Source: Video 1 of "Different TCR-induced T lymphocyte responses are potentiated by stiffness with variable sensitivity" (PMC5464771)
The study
The authors place primary human CD4+ T lymphoblasts (blood T cells activated and expanded in culture for at least 6 days) on polyacrylamide gels of 0.5, 6.4 or 100 kPa and test whether substrate stiffness affects T cell functions, including migration, gene expression, cytokine production, metabolism and proliferation.

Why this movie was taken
It is one of a set of migration movies covering the three stiffnesses, with or without T cell receptor-stimulating antibodies. Here the gel is the softest (0.5 kPa) and is coated only with ICAM-1-Fc, a ligand of the integrin LFA-1; no anti-CD3 or anti-CD28 antibody is on the gel. Single panel, transmitted light in greyscale, 10x or 20x objective, no fluorescent marker. Filming was done within the first 20-30 min of contact, one frame every 5 s; the printed clock runs from 0 to 500 s. Some frames in the file are repeats. No scale bar is given.

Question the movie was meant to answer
Do T lymphoblasts move on a soft ICAM-1-coated gel, and if so how fast, how far and with what shape?

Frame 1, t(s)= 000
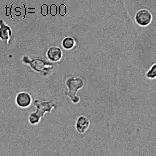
These human CD4+ T lymphoblasts are meeting ICAM-1 on a very soft gel, and some have already attached and polarized. In T cells generally, the integrin LFA-1 binds ICAM-1 and couples it through talin to actin. Arp2/3-driven actin polymerization then pushes out a thin lamellipodium at the front, while myosin II squeezes and detaches the rear, the uropod. On rigid ICAM-1 surfaces, high-affinity LFA-1 clusters under the mid-cell and the uropod is often lifted off (PMC2994845), so a rear knob need not be the gripping part. LFA-1/ICAM-1 bonds last longer under modest load (PMC3225382), so a 0.5 kPa gel that yields when pulled might weaken the grip. With no anti-CD3 on the gel to deliver a T cell receptor stop signal, the movie asks whether adhesion to ICAM-1 alone supports crawling here.

The population is mixed. Three cells near one another each have a thin, low-contrast front, broad or ruffled, and a compact, dense knob at the other end, most likely lamellipodium and uropod; their axes point different ways, as expected without an imposed chemical gradient. Four others remain round and sharply haloed, so they are thick and unspread, perhaps just landed, weakly adherent or unresponsive. An oval cell with dense internal structure may be starting to spread or in poor health. One still frame gives polarity but not movement, so the fronts are predictions: the cells should advance sheet-first, trailing the knob.

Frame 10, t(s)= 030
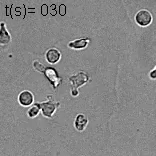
The T lymphoblasts are crawling, so LFA-1 on ICAM-1 gives enough grip for traction even on this 0.5 kPa gel. The central cell supports the predicted polarity: its sheet advances while the dense knob follows by about half a round-cell diameter in 30 s. If round cells are about 10 µm across, that is roughly 10 µm/min.

The smallest round cell was not unresponsive. Within 5 s it pushes out a protrusion on one side, then stretches into a spindle and shifts that way, its dense rear trailing. That speed suggests local actin assembly in a cell already primed to move.

The cell beside the round neighbour swings its front onto a new heading. A thin strand links the two at 5 s and is gone by 15 s, perhaps a brief adhesion pulled out as the front turned away. Its body then narrows and brightens, probably thickening or partly lifting, while a pale rear segment follows through a constricted waist, consistent with myosin II contraction. The lower cell reshapes its front repeatedly but its rear gains less, about a third of a diameter. The other three round cells remain unspread.

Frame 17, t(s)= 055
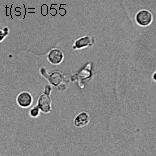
The crawling lymphoblasts are steering by competition between fronts: each grows several actin-driven protrusions, and some are withdrawn. The lower cell shows this best. It extends branches in different directions, then retracts its sideways spike between 50 and 55 s and keeps one arm toward the neighbouring crawler. Its dense rear barely moves, so extension is outpacing release, probably because adhesions somewhere behind the body still hold.

The neighbouring crawler, thick and narrow at 30 s, flattens again within 10 s, so that state was transient. It then puts out two separate thin lamellae while its rear thins into a knobbed tail and is drawn forward about half a cell diameter. The central cell splits its front between an arm toward this neighbour and a pointed one ahead. Its dense knob turns into a bright lobe pulled toward the body, which may mean the uropod is thickening or lifting off the gel.

The smallest crawler advances steadily with one front. The three round cells still do not spread; the oval cell turns and starts to slide, by about a quarter diameter, without a visible front.

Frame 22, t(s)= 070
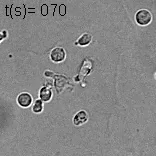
The lower T lymphoblast now turns extension into whole-cell movement. Its front arm thins and its body is pinched into segments by 60 s; by 70 s the body has moved forward into a compact mass, with the rear following by nearly half a round-cell diameter through a narrow waist. Myosin II squeezing cytoplasm forward while LFA-1 bonds at the rear give way would explain this. A thin, ruffled lamella lies ahead, so protrusion continues.

The neighbouring crawler broadens its two lamellae into an angular, nearly continuous fan as body and tail keep pace. The central cell settles its competition: the pointed front advances, while the arm toward its neighbour shrinks to a dense stub that trails alongside the bright rear lobe. That arm, which I read as a rival front, is now behaving as part of the rear.

The smallest crawler loses its thin front by 60 s and shortens into a pear while its rear still creeps forward, suggesting a pause in protrusion. The nearest round cell shifts slightly without spreading, perhaps only weakly attached.

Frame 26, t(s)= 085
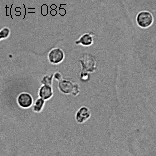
The crawling lymphoblasts are cycling at different phases. The lower cell relaxes by 80 s from a string of pinched segments into a smooth spindle, then pinches again by 85 s with a new ruffled lamella ahead. Waists that open and close within seconds suggest bursts of cortical myosin II contraction. Its rear barely moves, so the forward shift at 70 s has stalled, probably on remaining LFA-1 bonds.

The neighbouring crawler draws its rear knob forward over half a round-cell diameter while its fan collapses into an oval body with a narrow ruffled front: rear release now outpaces extension.

The central cell flattens into a broad round lamella and gathers its stub and bright lobe into one uropod, probably thick and raised off the gel, as is usual for T cells crawling on ICAM-1 (PMC2994845).

The smallest crawler restarts protrusion with a small ruffle as its tail stretches. The oval cell slides by about a quarter diameter without a visible front, and the round cells shift slightly, still unspread.

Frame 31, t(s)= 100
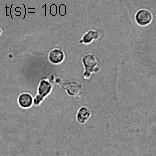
The crawling lymphoblasts are pulling their rears in again. The lower cell's stall ends: its rear advances by nearly half a round-cell diameter as the tight waist opens into a tapering tail, consistent with LFA-1 bonds giving way at the rear. Its ruffled lamella splits into two prongs by 90 s, then shrinks to a short stub beside its neighbour's tail. They may touch, but this view cannot show adhesion between them.

That neighbour fans out with several spikes by 95 s, then rounds up again. Its body moves forward about half a diameter, farther than its knob, so the tail thins under tension.

The central cell narrows its broad lamella into a compact body whose front barely advances. A side spike at 90 s becomes a knobbed arm, possibly a new competing front, while its uropod follows.

The smallest crawler turns its ruffle into a real lamella: it lengthens and advances with its tail knob in tow. The round cells remain unspread.

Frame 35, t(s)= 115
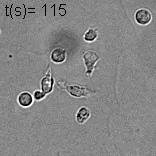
The crawling lymphoblasts are choosing one front over another. The lower cell drops the stub beside its neighbour's tail and by 105 s builds a new front, which by 115 s is a pointed lamella reaching toward the nearest round cell without clear contact. The body tightens at a waist, and the dense rear lobe shrinks between 110 and 115 s while its trailing edge creeps forward. Myosin II probably squeezes contents through the waist while adhesion still holds part of the rear.

The neighbouring crawler extends a thin tip nearly one round-cell diameter while its rear hardly moves. Its dense tail knob flattens into a pale lobe, perhaps as its contents move forward.

The central cell draws in the knobbed arm, so that possible rival front did not last, and spreads a broad lamella as its uropod follows.

The smallest crawler's lamella thickens into a rounded lobe by 105 s and is absorbed by 110 s; its tail knob is then pulled in by 115 s, leaving a compact body with small spikes. The round cells stay unspread; the nearest one slides slightly.

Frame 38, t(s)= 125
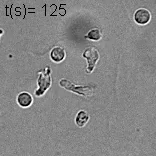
The crawling lymphoblasts are replacing pointed fronts with broader ones and drawing up their rears. The lower cell withdraws most of its pointed lamella by 120 s, then builds a blunt, two-pronged front by 125 s that reaches about as far as the old tip. Its waist opens, the rear lobe merges into a tapered tail, and the rear edge advances about a quarter of a round-cell diameter. Relaxed cortical contraction plus LFA-1 release would explain this.

The neighbouring crawler trades its thin tip for a fan-like lamella while its body slims. Its tail lobe rounds up and sharpens, so the forward emptying I suggested at 115 s is doubtful.

The central cell advances front and uropod together by about a quarter diameter, its lamella narrowing and folding on one side.

The smallest crawler repolarizes: spikes shift around its edge, then it moves sideways with a short dense tail behind, probably a new uropod.

The oval cell slides without a visible front, probably passively; the round cells stay unspread.

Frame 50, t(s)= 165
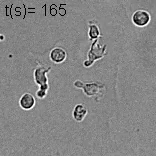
The crawling lymphoblasts differ in whether protrusion becomes displacement. The neighbouring crawler gains most: its tail lobe advances about one round-cell diameter, fastest between 125 and 130 s as its body rounds up, then more slowly behind a rebuilt, ruffled lamella. Abrupt LFA-1 release followed by steadier traction would fit, with myosin II probably maintaining the narrow neck.

The lower cell brightens and folds at its front by 135 s, probably lifting or thickening, then sends out a thin process that largely retracts by 155 s. It broadens again and pinches behind, but its rear gains almost nothing, so anchorage probably limits it.

The central cell spreads a spiky fan and pulls its uropod forward about half a diameter, its front arm reaching close to the smallest crawler by 165 s. That cell has swung its tail round and formed a new front pointing away; the swing began before visible contact, so contact need not be the cause.

The oval cell slides about 0.4 of a diameter back the other way. The round cells wander independently of it and of one another, so no shared flow or drift carries them; loosely held cells could still be moving passively.

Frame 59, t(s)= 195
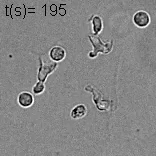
The crawling lymphoblasts keep pulling up their rears while several steer. The lower cell's stall breaks: its rear shifts by about a third of a round-cell diameter by 175 s, partly sideways, then holds while the front changes. Ruffles give way by 195 s to a thin two-pronged fan, one edge meeting the round cell, and the pinched tail beads merge into one lobe. A few LFA-1 bonds releasing, then re-anchorage during Arp2/3-driven spreading, would fit.

The neighbouring crawler turns sharply by swinging its front aside first; its tail lobe follows by over half a diameter, and a cupped, ruffled lamella forms on the new heading.

The central cell advances its uropod by about as much, yet splits its front into two broad lamellae. One arm meets the smallest crawler's tail, which stretches to a point at 185 s, perhaps a transient adhesion; by 195 s a narrow gap separates them. That crawler keeps moving away by about half a diameter, losing most of its frontal ruffle.

The oval cell mainly rotates; the round cells stay unspread.

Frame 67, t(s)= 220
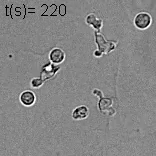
The crawling lymphoblasts reshape their fronts faster than they shift their rears. The lower cell reroutes at the round cell: by 205 s it pulls in the free prong and sends a thin process along the neighbour's edge. By 215 s that front collapses into a thick, bright body against the round cell, then regrows a short side prong. Its rear gains nearly half a round-cell diameter. Contact may deflect it, but its free-space switches were similar.

The neighbouring crawler contracts first, then spreads a broad, thin lamella by 220 s. Its bent tail closes up by over half a diameter while the leading edge barely advances, so rear release dominates.

The central cell keeps both arms as its uropod follows. A gap separates one arm from the smallest crawler's tail at 200 s, then a thin link forms by 205 s as the arm rounds forward. The tail holds almost still after that, while its cell re-extends a wedge away and pinches into two lobes. Cell-cell adhesion or LFA-1 anchorage to the gel could hold the tail.

The round cells remain unspread.

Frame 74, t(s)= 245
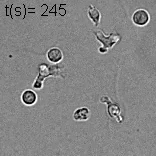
The smallest crawling lymphoblast breaks its renewed contact with the central cell. It goes from two lobes to a spindle with a spiky front that advances about three-quarters of a round-cell diameter, while its tail tapers, creeps forward and stays linked until about 240 s. A clear gap is open by 245 s, without obvious recoil, so the tether was probably weak by then. The central cell keeps both arms and pulls its uropod forward by nearly half a diameter.

The lower cell resolves another front competition. It spreads against the round cell at 225 s, then splits by 235 s into a thin arm along that cell and a dense knob. Within 5 s the knob becomes a fingered lamella, suggesting rapid actin assembly, and the arm withdraws into the thick body. Its rear gains almost nothing, so it is steering while anchored.

The neighbouring crawler folds and narrows its broad lamella as its tail advances by about three-quarters of a diameter, consistent with contraction and LFA-1 release. The round cells remain unspread.

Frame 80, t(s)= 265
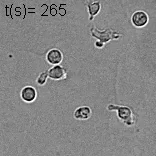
The lower lymphoblast commits to the fingered front it built at 245 s. Within 5 s its thick body flows into that thin lamella, and by 255-265 s it has regathered as a compact mass with a ruffled edge, nearly one round-cell diameter further on. Its rear advances only about a third as far behind a tight neck, and its dense lobe lengthens and pales by 265 s. Cytoplasm probably moves forward under myosin II squeezing before adhesions behind the body fully let go.

The neighbouring crawler rebuilds a ruffled lamella as its body advances steadily; its tail follows by about three-quarters of a diameter, mostly after 255 s.

The central cell fills the notch between its arms with a broad, concave lamella, thins one arm to a spike, and pulls its uropod forward nearly half a diameter.

The smallest crawler moves off, its freed tail still drawn into a knob. Gel anchorage or rear contraction can therefore shape it without a neighbour's hold.

The round cells stay unspread.

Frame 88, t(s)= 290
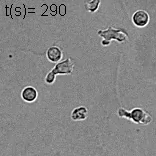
The crawling lymphoblasts are again turning new protrusions into displacement. The lower cell's compact body flattens into a thin, fingered lamella by 275 s, and the front swings to pass beside the round cell, then reshapes through folds into a ragged wedge by 290 s with little net gain. Its tail packs into a dense knob, then advances over half a round-cell diameter, mostly after 275 s. This fits contraction with LFA-1 release following spreading.

The neighbouring crawler draws its tail forward by about three-quarters of a diameter, mostly by 280 s as its body tightens. It then relaxes into a smooth, rounded lamella on a new heading, a contract-then-spread cycle.

The central cell reverses its bias: the arm I described thinning to a spike broadens into the main front, while the other shrinks to a dense stub. Its uropod follows by nearly half a diameter.

The smallest crawler absorbs its tail knob as it leaves the field; the round cells remain unspread.

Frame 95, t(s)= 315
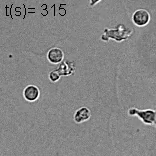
The crawling lymphoblasts are reorganizing their fronts while one makes most of the ground. The neighbouring crawler abandons its smooth, rounded lamella within 5 s for a dense point. It then spreads a lamella to one side by 300 s, but by 305 s a front reaches along the earlier heading and the body follows it out of view. Its tail advances fairly steadily through these switches, by about two-thirds of a round-cell diameter, so LFA-1 release probably keeps pace with contraction.

The central cell ends its arm competition. The losing stub is drawn in and the uropod swings alongside it, forming a two-lobed rear behind one ruffled front: a three-armed cell becomes bipolar. Realignment exceeds forward gain.

The lower cell's wedge smooths, then crumples into bright folds after 300 s, probably lamella lifting or ruffling off the gel. Its front barely gains and its rear shifts about a third of a diameter, mostly by 300 s, consistent with poorly anchored protrusion.

The round cells remain unspread.

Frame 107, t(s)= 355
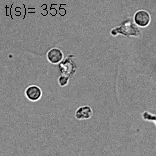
The lower lymphoblast gives up its crumpled front and realigns. Its folds gather into a thick, bright body by 330-335 s, and over the same 10 s its rear swings sideways by about half a round-cell diameter, then barely moves. Myosin II contraction with abrupt release at the rear would explain this. A stubby arm then meets the round cell at 340-345 s and is largely drawn back, while a thin lamella forms on a heading alongside it. The cell has turned more than advanced.

The central cell fuses its two rear lobes into one knob within 5-10 s and pulls it forward by over half a diameter. Its front is already split into prongs by 325 s. A thin lamella fills between them to make a triangular fan beside another round cell, but the prong next to that cell does not merge: it thickens into a bright, probably raised lobe that is still there at 355 s.

The neighbouring crawler's tail advances about one diameter in bursts, before 325 s and after 345 s, with near-arrest between, suggesting stepwise rather than the steady release I described at 315 s. The round cells remain unspread.

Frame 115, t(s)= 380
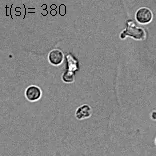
The central lymphoblast turns rear contraction into another front competition. Its uropod moves forward by over half a round-cell diameter, mostly by 365 s, then nearly stops after 370 s. Its bright lobe beside the round cell becomes a distinct arm, while the rest of the fan becomes a smooth, broad lobe that gains ground. The round cell shifts away by about a fifth of its diameter between 365 and 380 s; the arm may have pushed it, but round cells here wander as far without contact.

The lower cell ruffles ahead with little net gain while its rear stays put until 375 s. Within the next 5 s the rear jumps about a quarter of a diameter as the body becomes a bright, thick wedge above a tight neck. Myosin II tension building until LFA-1 bonds toward the rear release would explain this delay.

The neighbouring crawler's tail keeps leaving the field, this time without an obvious burst. The round cells stay unspread.

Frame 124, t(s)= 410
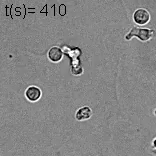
The lower lymphoblast converts its 375-380 s contraction into movement. Its wedge first thins into a spiky front, which by 390 s splits into two fine processes. The process toward the round cell is withdrawn within 5 s, and the body elongates into a thick column. Its rear holds until 390 s, then advances nearly one round-cell diameter in 20 s, fairly steadily rather than in one jump. Many LFA-1 bonds failing in turn while myosin II contracts would explain this. By 410 s the column pinches into segments and its front bends into an arm meeting the round cell.

The central cell again becomes bipolar. Its losing arm stretches into a thin bridge to the other round cell, lasting from about 390 to 400 s, then detaches, while the other arm forms a ragged front. Its uropod gains about a third of a diameter. That round cell now slips back toward the crawler, perhaps pulled at first, but slipping continues after release. The round cells remain unspread.

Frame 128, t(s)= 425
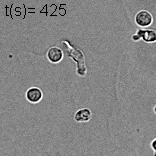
The lower lymphoblast relaxes after its contraction and turns the released length into a forward-reaching front. Its pinched column opens by 425 s into a smooth, flattened spindle, probably as cortical myosin II tension eases and the cell spreads back onto ICAM-1. The arm that met the round cell is not withdrawn this time: its tip advances by about half a round-cell diameter in similar steps, skirting that cell until a gap opens. The rear swings sideways by about a quarter diameter without advancing, so some LFA-1 anchorage probably persists while the cell straightens.

The central cell is in the opposite phase. Its thin, flat body thickens between 415 and 425 s and pinches behind, as its tail knob moves forward about half a diameter and its front leaves the field. This fits contraction with continuing uropod release. The round cell beside it shifts by about a fifth of a diameter, partly along the crawler's heading, with no visible bridge. The round cells remain unspread.

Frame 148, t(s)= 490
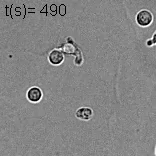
The lower lymphoblast converts its straightened shape into rear advance, then stalls as it turns back on the round cell. Its spindle pinches by 445 s into an oval body and tail lobe, and the rear gains nearly one round-cell diameter by 465 s without a single large jump; myosin II contraction with successive LFA-1 release would explain this. Its front splits, re-forms a thin tip, then swings toward the round cell as bright ruffles by 465 s. By 490 s an arm lies against that cell while a dense knob projects elsewhere, perhaps a rival front. The skirting at 425 s was therefore temporary. The round cell shifts by about a fifth of a diameter after 465 s, but across the line of contact rather than away from the crawler and no farther than it wanders untouched, so nothing shows that it was pushed.

The central cell relaxes from thick to broad and angular by 445-455 s, while its knob pauses at 430-450 s and then advances, nearly one diameter in all and fastest after 480 s. The round cells remain unspread.

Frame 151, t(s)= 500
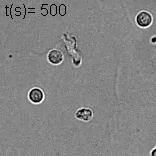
The lower lymphoblast resolves its last front competition in favour of the knob. By 495 s the dense knob opens into a thin, fingered lamella while the arm on the round cell shortens. By 500 s that arm is gone, a clear gap separates the two cells, and the three-armed body is a single axis with its ruffled front about 0.4 of a round-cell diameter further on. The knob I called a possible rival was therefore the next front, as at 245 s, probably through rapid actin assembly. Its rear shifts slightly sideways without advancing, so the new front has not yet been followed by rear release. The round cell moves very little, no more than its round neighbours.

The central cell's tail knob advances about a third of a diameter, mostly after 495 s.

Across 500 s, ICAM-1 alone supports repeated extension, contraction and rear release on this soft gel, with frequent switching of fronts. The round cells never spread, so the response is not universal; this movie alone cannot show how stiffness changes it.

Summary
Human T lymphoblasts crawled on soft, ICAM-1-coated gel by repeating three loosely coupled steps. Thin lamellae or spikes extended ahead, the body pinched and thickened, and the dense rear knob (uropod) was pulled up. Other work attributes these to Arp2/3-driven actin assembly, myosin II contraction and LFA-1 release; none is labelled here. On other ICAM-1 surfaces, high-affinity LFA-1 sits under the mid-cell and the uropod is lifted (PMC2994845), so a stalled knob does not show where the cell is held.

Three cells in full view were polarized at 0 s, and a small round cell joined them within 5 s. Fronts often split: the central cell had two broad arms by 195 s, became bipolar by 315 s, then split and resolved again by 410 s. Rears often stalled and then caught up, as in the lower cell at 375–410 s. The neighbouring crawler was fastest, with only its tail in view by 355 s. The lower cell turned repeatedly near a round cell and built a new fingered front at 495–500 s. Three round cells never spread. They wandered independently; one shifted nearly a diameter in 500 s with no visible front. The oval cell slid up to about half a diameter and rotated, also without a clear front.

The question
Yes: four of eight tracked cells crawled; polarized cells cut by the field edges were not counted. From 0, 100, 220, 355 and 500 s, the central rear travelled about 8.5 round-cell diameters (net 7) and the lower rear about 6 (net 5). The neighbouring crawler's rear travelled about 9.5, nearly straight, by 355 s. That is roughly 0.7–1.6 diameters/min, or 7–16 µm/min if a diameter is 10 µm; T cells on ICAM-1 elsewhere average 13–17 µm/min (PMC2994845). Marks on the gel stay fixed, so stage drift is excluded. Crawlers had changing lamellae and a knobbed uropod. Movement and shape are answered clearly, speed and distance partly: there is no scale bar, few cells, and fast cells leave. Comparing stiffnesses needs measurements from the other movies.

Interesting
1. Fronts switch more than paths do. The neighbouring crawler's rear kept a nearly straight course despite repeated front changes. A stable uropod may preserve direction: in another T cell line, losing it by microtubule disruption caused frequent turning, and ROCK inhibition restored persistence (PMC2808253). Moderate confidence, few cells. Test: label actin and myosin II, track front and rear separately, and perturb microtubules and ROCK.

2. Polarization looks almost all-or-none here. One round cell polarized within 5 s; three stayed round for 500 s. Softness alone is unlikely to be the cause: cells also stay round in the companion 6.4 and 100 kPa ICAM-1 movies. The state is not fixed either, since one round cell on 100 kPa polarized only after about 100–200 s. Cells may differ in LFA-1 activation, adhesion or viability. Test: image active LFA-1 and a viability dye, or activate LFA-1 with manganese.

3. The central cell's arm touched the smallest crawler's tail twice, at about 180–190 s and, after a gap at 195–200 s, at 205–240 s, when the tail lagged. Cell-cell adhesion or gel anchorage could hold it; low confidence, since a free tail looked similar later. Test: membrane labels with interference reflection microscopy, and antibodies blocking cell-surface ICAM-1 but not the coating.

